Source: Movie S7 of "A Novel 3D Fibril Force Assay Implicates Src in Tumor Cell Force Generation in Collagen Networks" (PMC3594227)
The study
The authors place MDA-MB-231 human breast cancer cells in a 3D fibrillar collagen I gel on top of a soft polyacrylamide gel containing fluorescent tracer beads. Bead motion is used to calculate the forces cells pass through the collagen. They compare cells expressing GFP-tagged wild-type Src kinase or constitutively active Src (Y527F).

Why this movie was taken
It shows the force analysis over time for one cell, captioned as active Src; Movie S6 is the wild-type counterpart. Left, "Cell + Beads": GFP-Src cell (green) and, from the panel title, beads (magenta); collagen is not shown. Middle: size of the 3D gel displacement. Right: size of the calculated 3D stress at the gel surface. Zero is each bead's median position over the whole recording. Colour-bar units are not printed and the ranges change between frames, so read the numbers. Per the methods, stacks were taken every 20 min for 8 h, which fits the 25 frames; the full camera field is about 273 µm wide. No clock or scale bar.

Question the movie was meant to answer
Where and how strongly is the gel deformed and stressed near this cell, and does this change over time?

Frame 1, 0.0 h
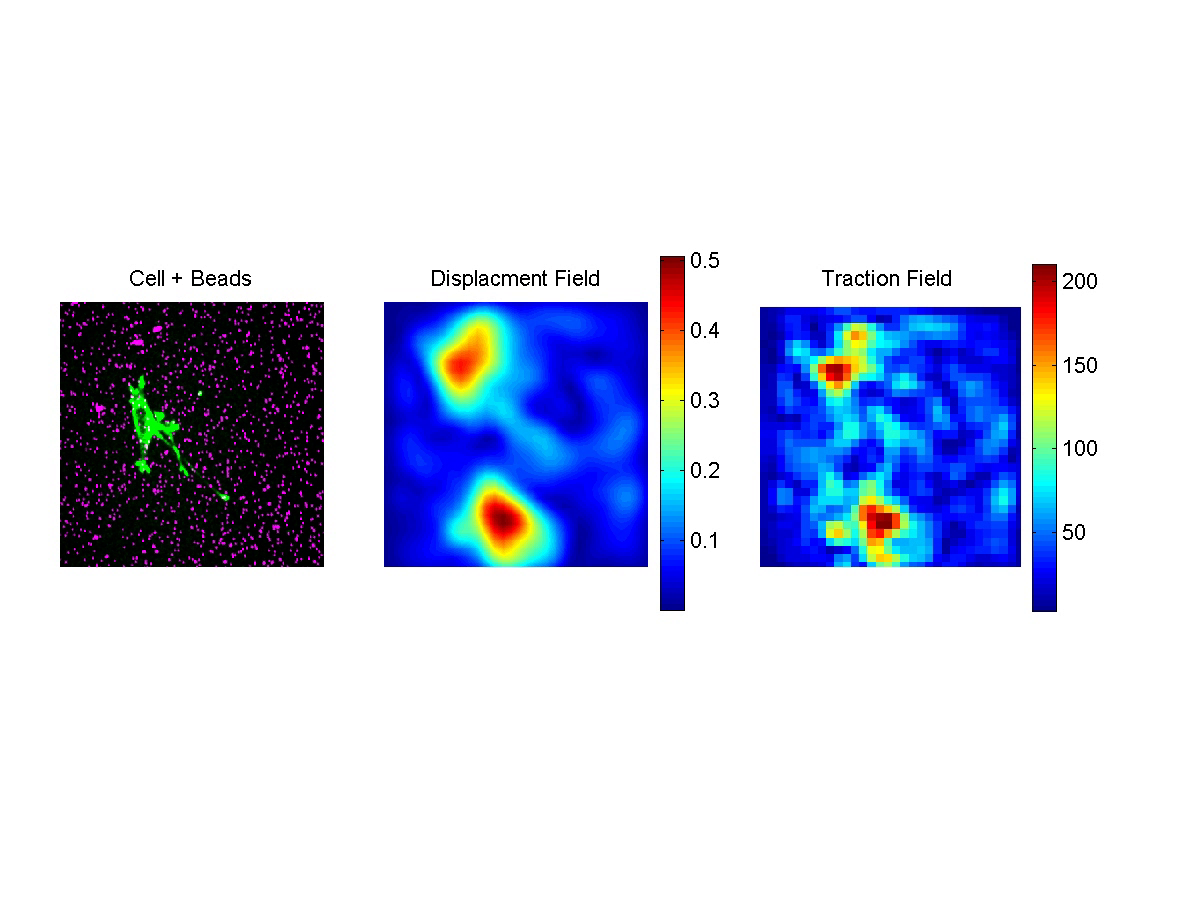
The system is a contractile breast cancer cell coupled to a soft elastic gel through a fibrous collagen layer. In cells like this, integrins grip collagen, actomyosin pulls on those adhesions, and the fibres carry tension down to the polyacrylamide, where the beads move. Src phosphorylates adhesion proteins such as FAK, paxillin and p130Cas, and so promotes adhesion turnover and protrusion. The Y527F mutant lacks the inhibitory tail tyrosine and stays active. The experiment asks what force such a cell passes through the collagen, and whether that force is steady or shifting.

GFP-Src shows an irregular, elongated cell with a forked upper end, a stalk and foot at the lower end, and a thin, branched process that extends obliquely to a bright tip. The gel is deformed mainly in two patches, peaking near 0.5 (probably µm), with stress just above 200 (probably Pa). One lies just beyond the upper tip; the other is about 50 µm past the lower foot, with little beneath the cell body. The maps give magnitude only, but the beads in both patches sit toward the cell relative to their median positions, as expected if it pulls its two ends together. The far patch lies beyond visible GFP, so collagen probably carries that load. Because zero is a median, a constant pull would still be hidden.

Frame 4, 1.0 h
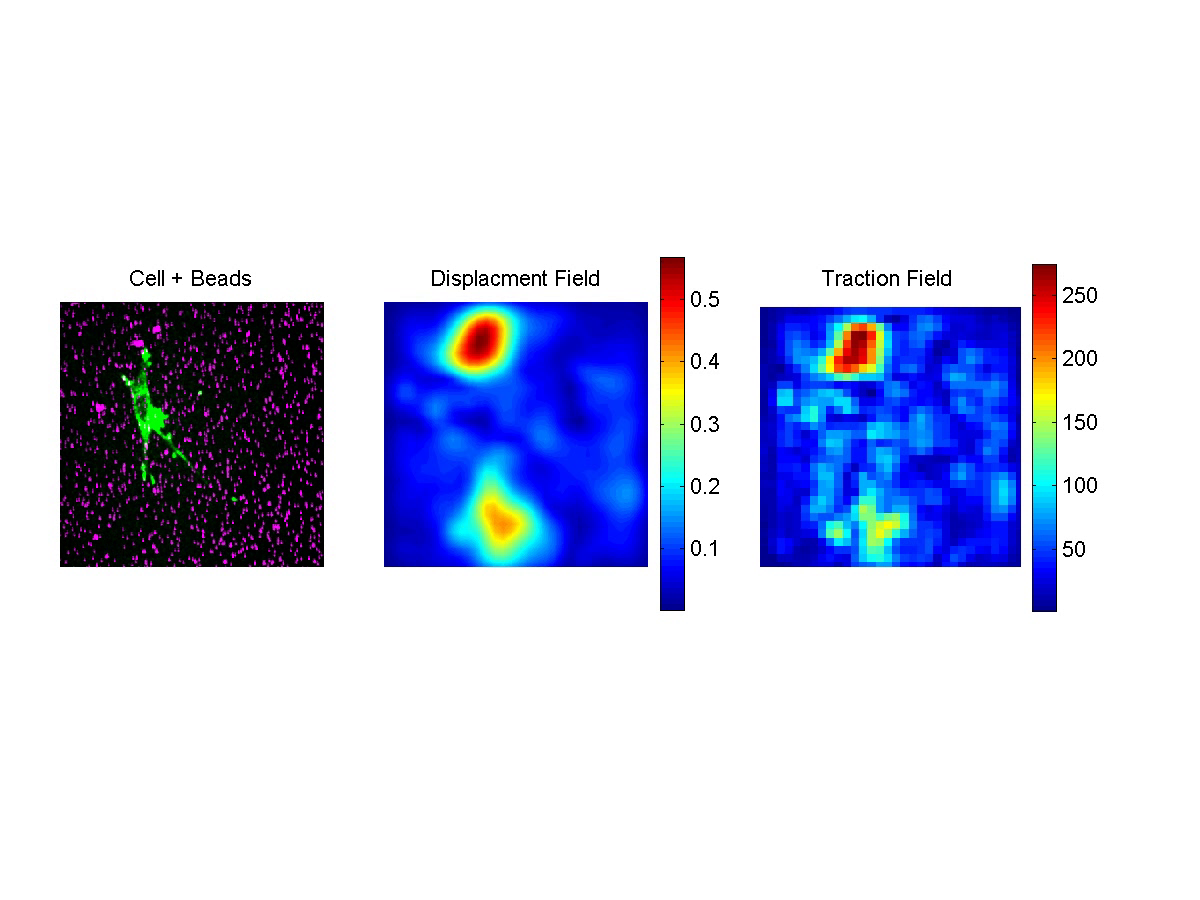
The cell is shifting its mechanical load toward its upper end as it extends a protrusion there. The longer of its two upper tips advances by roughly 30 µm while the short side branch lengthens a little, and the nearby deformation patch moves outward in the same direction. Its stress focus starts shifting by 0.3 h, before most of the visible extension. The beads just ahead of the tip move back toward the cell, and by more as the tip advances, so this patch is real traction by the cell on the gel. Upper displacement dips from about 0.43 to 0.37, then climbs to about 0.57, with peak stress now above 250. The lower patch, also displaced toward the cell, stays strong until 0.7 h, then drops to about 0.4 and 170.

Probably new integrin adhesions on collagen are being loaded by actomyosin at the upper tip, while the lower anchorage partly slips or disassembles, though neither is visible here. The drop means that the lower gel is moving back outward, as expected when a pull eases. It rests on one time point, in which the beads look drawn out.

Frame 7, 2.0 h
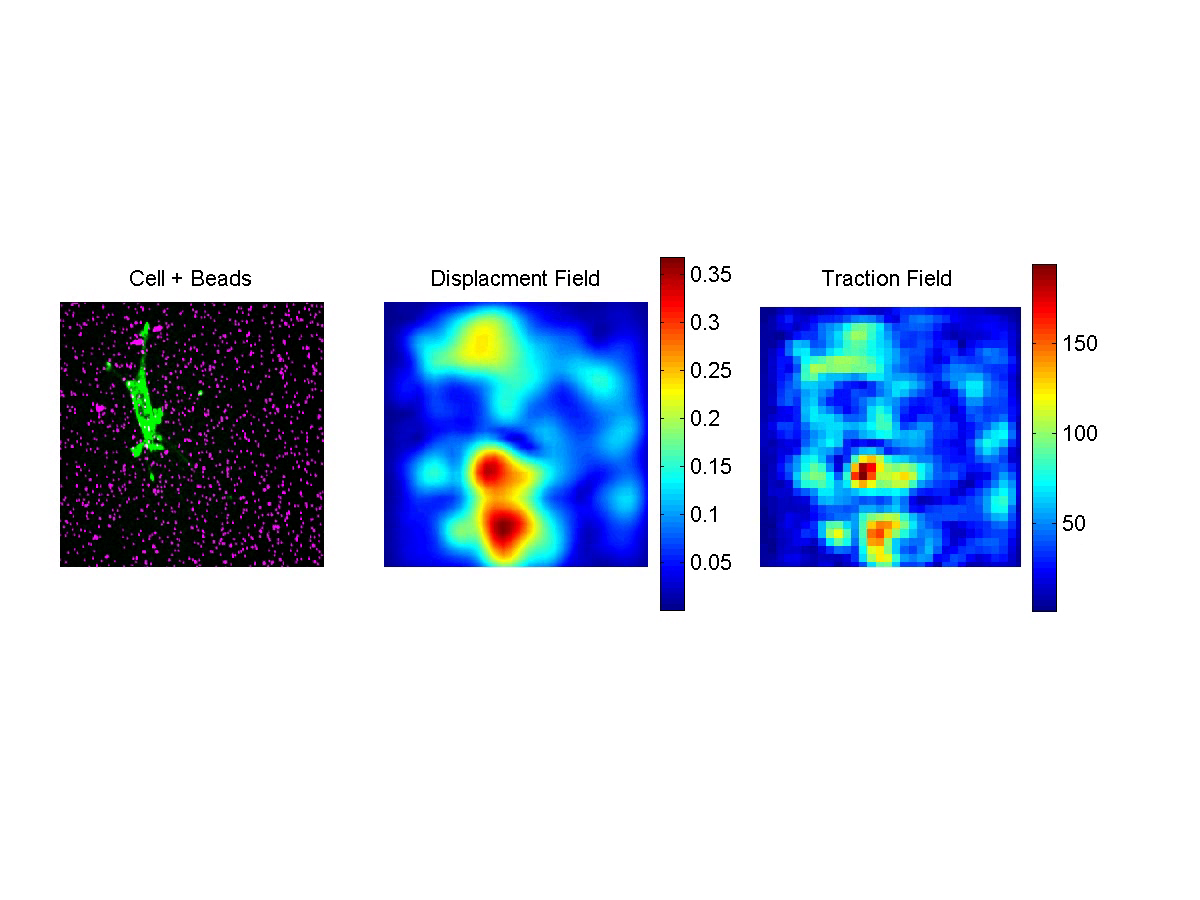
The cell's load has moved from its leading end to its rear, even as the leading end keeps advancing. The upper process grows longer and thinner, yet displacement there falls steadily from about 0.57 to 0.23 and stress from about 270 to 100, and the beads ahead of it return to their median positions. So extension and strong pulling are not locked together. The remaining upper stress spreads toward the side branch, whose bright tip is joined to the body only by a faint stalk.

At the lower end the cell rebuilds its protrusions. The straight stalk and foot fade by 1.3 h, leaving a small GFP fragment, and the oblique process shortens and has largely withdrawn by 1.7 h. Two new lobes then push out from the base of the body. A compact stress focus strengthens just beyond them, from about 130 at 1.3 h to 195 by 2.0 h. The beads there move slightly toward the cell, which favours a new grip on collagen over recoil of the gel as the old process lets go, but the in-plane shift is small.

The far lower patch holds near 0.36 and 150–160, still displaced toward the cell. Its earlier drop was therefore sustained, and it stands out now mainly because the upper patch weakened.

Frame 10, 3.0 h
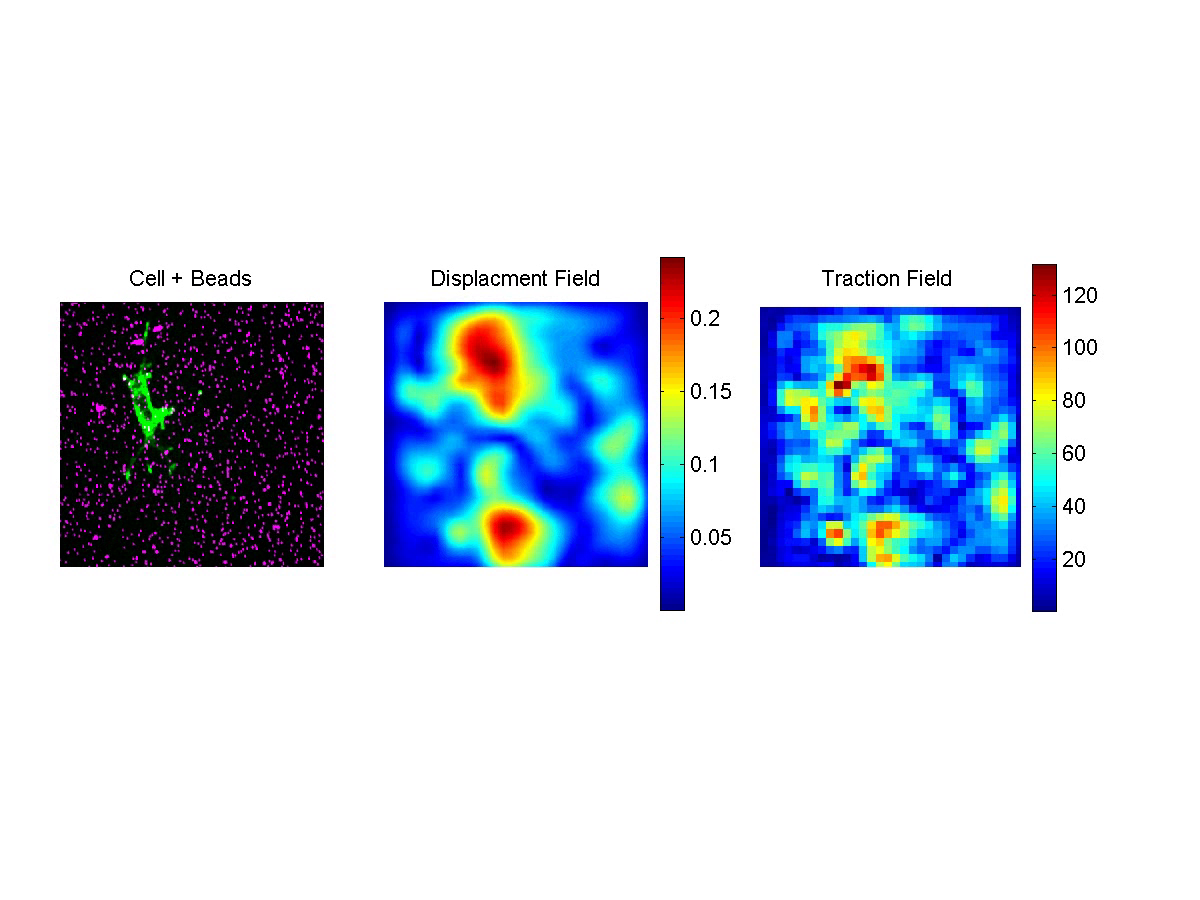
The cell's rear load proves short-lived: the strongest focus reappears at the front, but now at the base of the leading process instead of its tip, and then weakens. The compact focus below the body is gone by 2.3 h, replaced by spots along one flank, the strongest just beyond one of the new lower lobes. These too weaken sharply by 2.7 h, when a single focus near 210 appears at the upper shoulder of the body. Meanwhile the leading process thins to a faint stalk with a GFP-rich tip. The two lower lobes grow into thin, diverging processes with bright tips, so the so-called rear is still exploring the collagen, and a prong pushes out from the flank by 3.0 h.

Probably small groups of adhesions load and release within about 20 min. Src-driven turnover could do this, but ordinary adhesion cycling could too. The shoulder may now bear tension the thinning process no longer carries, though the beads there show no clear in-plane direction.

By 3.0 h peaks fall to about 0.24 and 130, the lowest so far, and the far lower patch declines too after briefly rising to 0.41. Its shift toward the cell has disappeared by 3.0 h, so its pull has eased to around the median. The cell may be in a quieter state.

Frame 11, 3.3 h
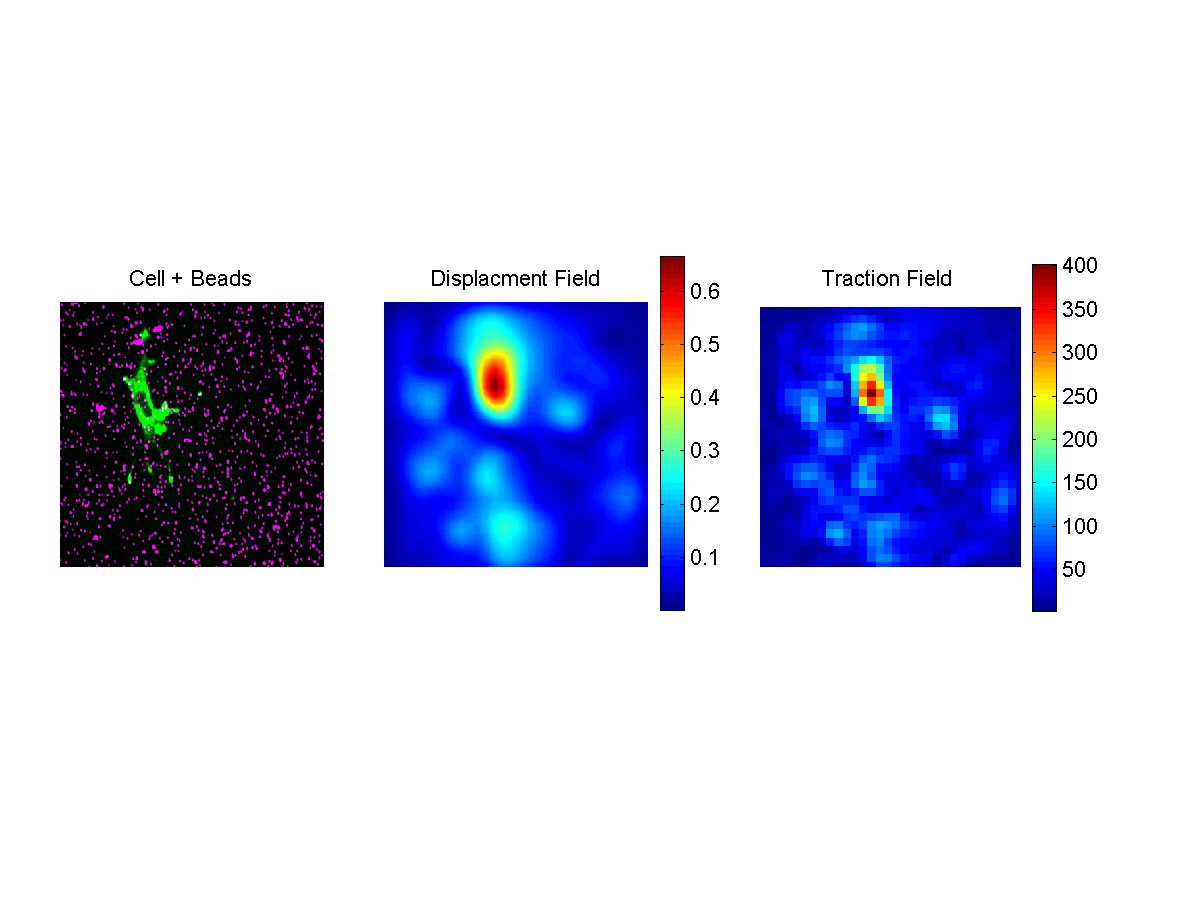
The cell's low-force interval ends abruptly with the strongest, most localised load so far. Peak displacement rises from about 0.24 to 0.66 and stress from about 130 to 400 within one 20 min step. This single focus lies just outside the upper flank of the body, between it and the separate, stationary GFP spot, slightly rearward of the 3.0 h shoulder focus. The far lower patch looks weaker mainly because the scale expanded; it stays near 0.27, so the surge is local.

The beads at the focus jump about half a micrometre along the flank toward the cell's prong and rear lobe, so the cell is pulling here; a bundle recoiling away from it would move the other way. A small new spot near 135–150 appears farther out on the same side, and its beads also shift toward the cell, consistent with a long-range pull through collagen.

The body keeps its outline, apart from a lobe swelling beside the flank prong and a thicker tip on the leading process, so this mechanical change needs little change in shape. Probably actomyosin is loading a few adhesions near the prong, with collagen passing the tension on. The 3.0 h low was therefore a lull, not lasting relaxation.

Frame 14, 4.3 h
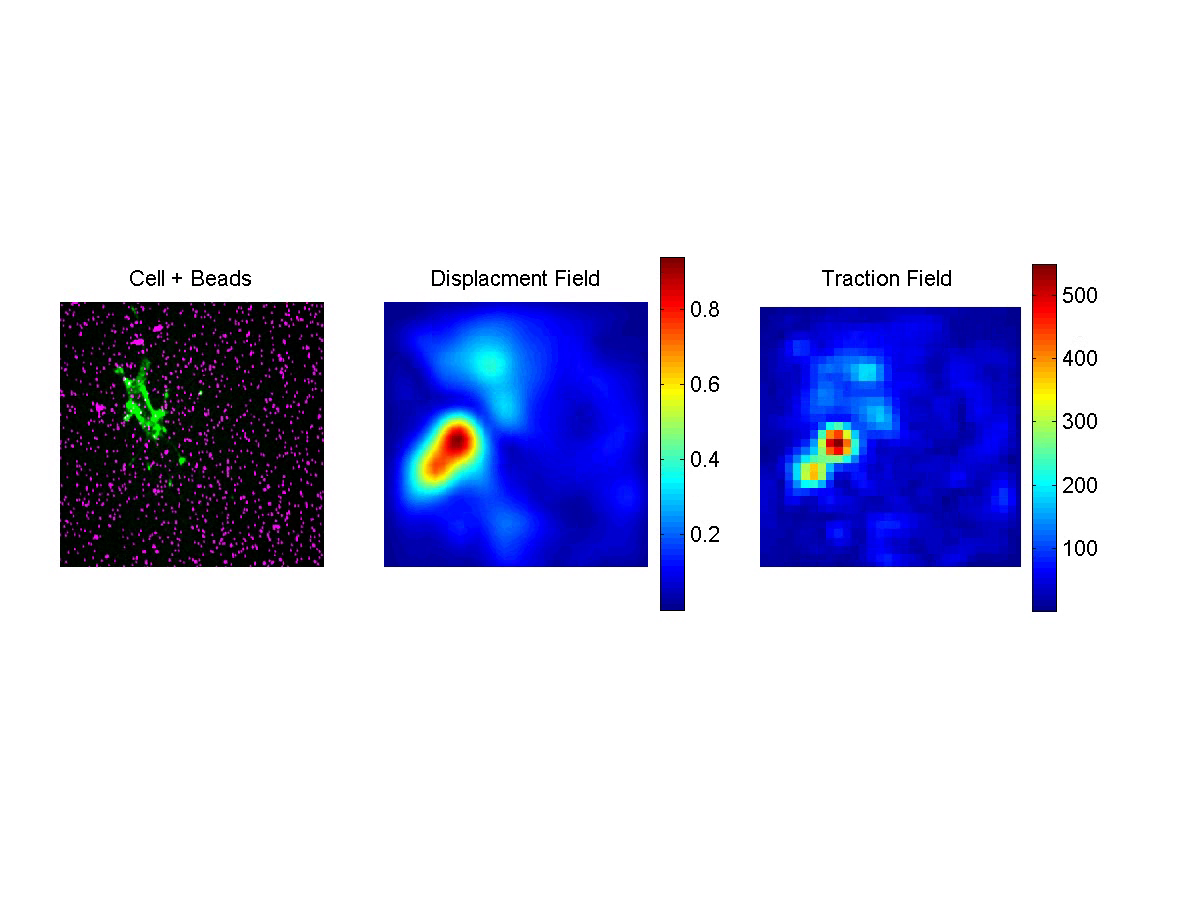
The cell now switches its main load from the upper flank to the opposite flank at its rear, where tension builds beyond the 3.3 h surge. By 3.7 h the upper focus has split in two and peak stress has fallen to about 275, so that surge lasted only one or two time points. At 4.0 h a new pair of foci appears, one beside the rear of the body and a weaker one farther out where no GFP is visible. By 4.3 h this pair has grown in place to about 0.94 and 550, the highest so far, while the upper sites fade to just under 200.

The switch coincides with a change on that same side. Between 3.7 and 4.0 h the tip of the nearer thin lower process pulls back about 20 µm toward the body, and a new lobe bulges from the flank. The beads of the pair are displaced the same way, toward the body. Probably the process shortens while still gripping collagen and drags the gel with it, which would also explain a focus near where its tip had been. Inward bead motion and stepwise growth favour progressive loading over recoil. On the other flank a prong lengthens at 4.0 h and then thins, and a fresh oblique process extends.

The far lower patch stays near 0.2–0.24, so the build-up is again local.

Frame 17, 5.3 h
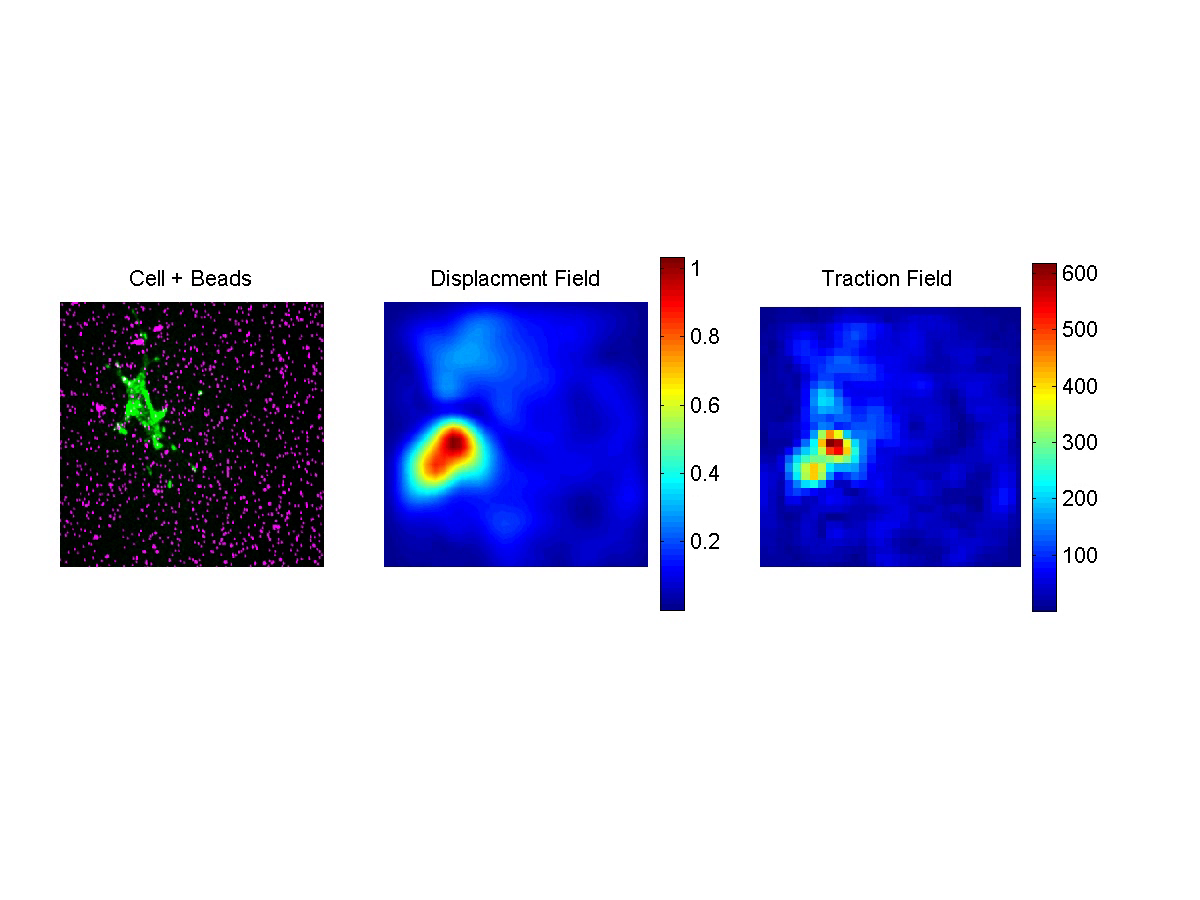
The cell now holds its rear grip instead of releasing it. The paired foci beside its rear stay in nearly the same places, and the peak climbs to about 1.14 and 670 at 5.0 h, the highest so far, before easing to about 1.03 and 615. The outer focus strengthens by 4.7 h and weakens again by 5.3 h, so load sharing, presumably through collagen, shifts while the main grip persists.

A third, weaker focus appears farther up the same flank by 4.7 h and remains near 200 at 5.3 h, while the sites on the opposite flank fade. The cell also shows a clearer prong on the loaded flank, its tip near the main focus. Probably new adhesions there join or stabilise the grip, though they are unseen. The GFP dimming at 5.0 h reverses, so it is not evidence of retraction.

This load has lasted over an hour, so rapid 20 min release is not the rule for every site. The beads at the pair stay displaced toward the body by up to about 1 µm throughout, which fits maintained contraction. Far below the cell, by contrast, the beads now sit slightly outward of their median, so the pull that acted there in the first hours is gone.

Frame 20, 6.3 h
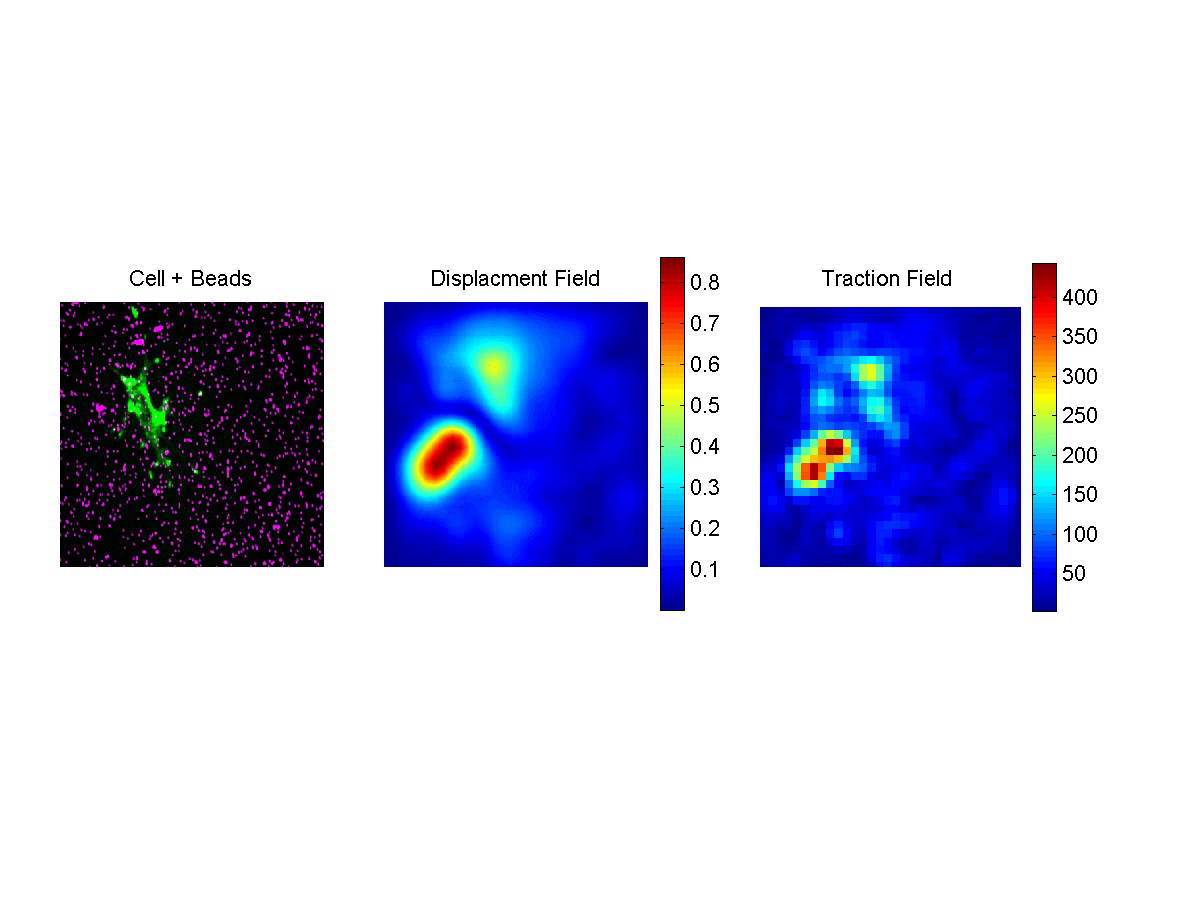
The cell is slowly easing its rear grip while tension builds again on the opposite, upper flank. The inner rear focus falls steadily from about 615 to 440, but the outer one stays above 400 and matches it from 6.0 h. Displacement briefly rises to about 1.1 at 5.7 h, then falls to 0.86, still directed toward the body. Load is now shared more evenly along this side, so this is a gradual redistribution and not a sudden release.

Across the body, stress is visible by 5.7 h and resolves into two foci by 6.0 h. They reach about 260 and 200 by 6.3 h, near the 3.3–3.7 h sites, so the cell may be reusing the same collagen attachments. The beads at both shift along the flank toward its rear half, as they did at 3.3 h, so renewed pulling explains this better than recoil.

The prong on the loaded flank thins to a faint stalk with small bright spots. The lower end meanwhile extends into a thin process with a bright tip that reaches down toward older GFP fragments, so this is probing and not simply a trailing tail. The rear load outlasts the prong's thinning, weakening my suggestion that adhesions at its tip stabilised the grip.

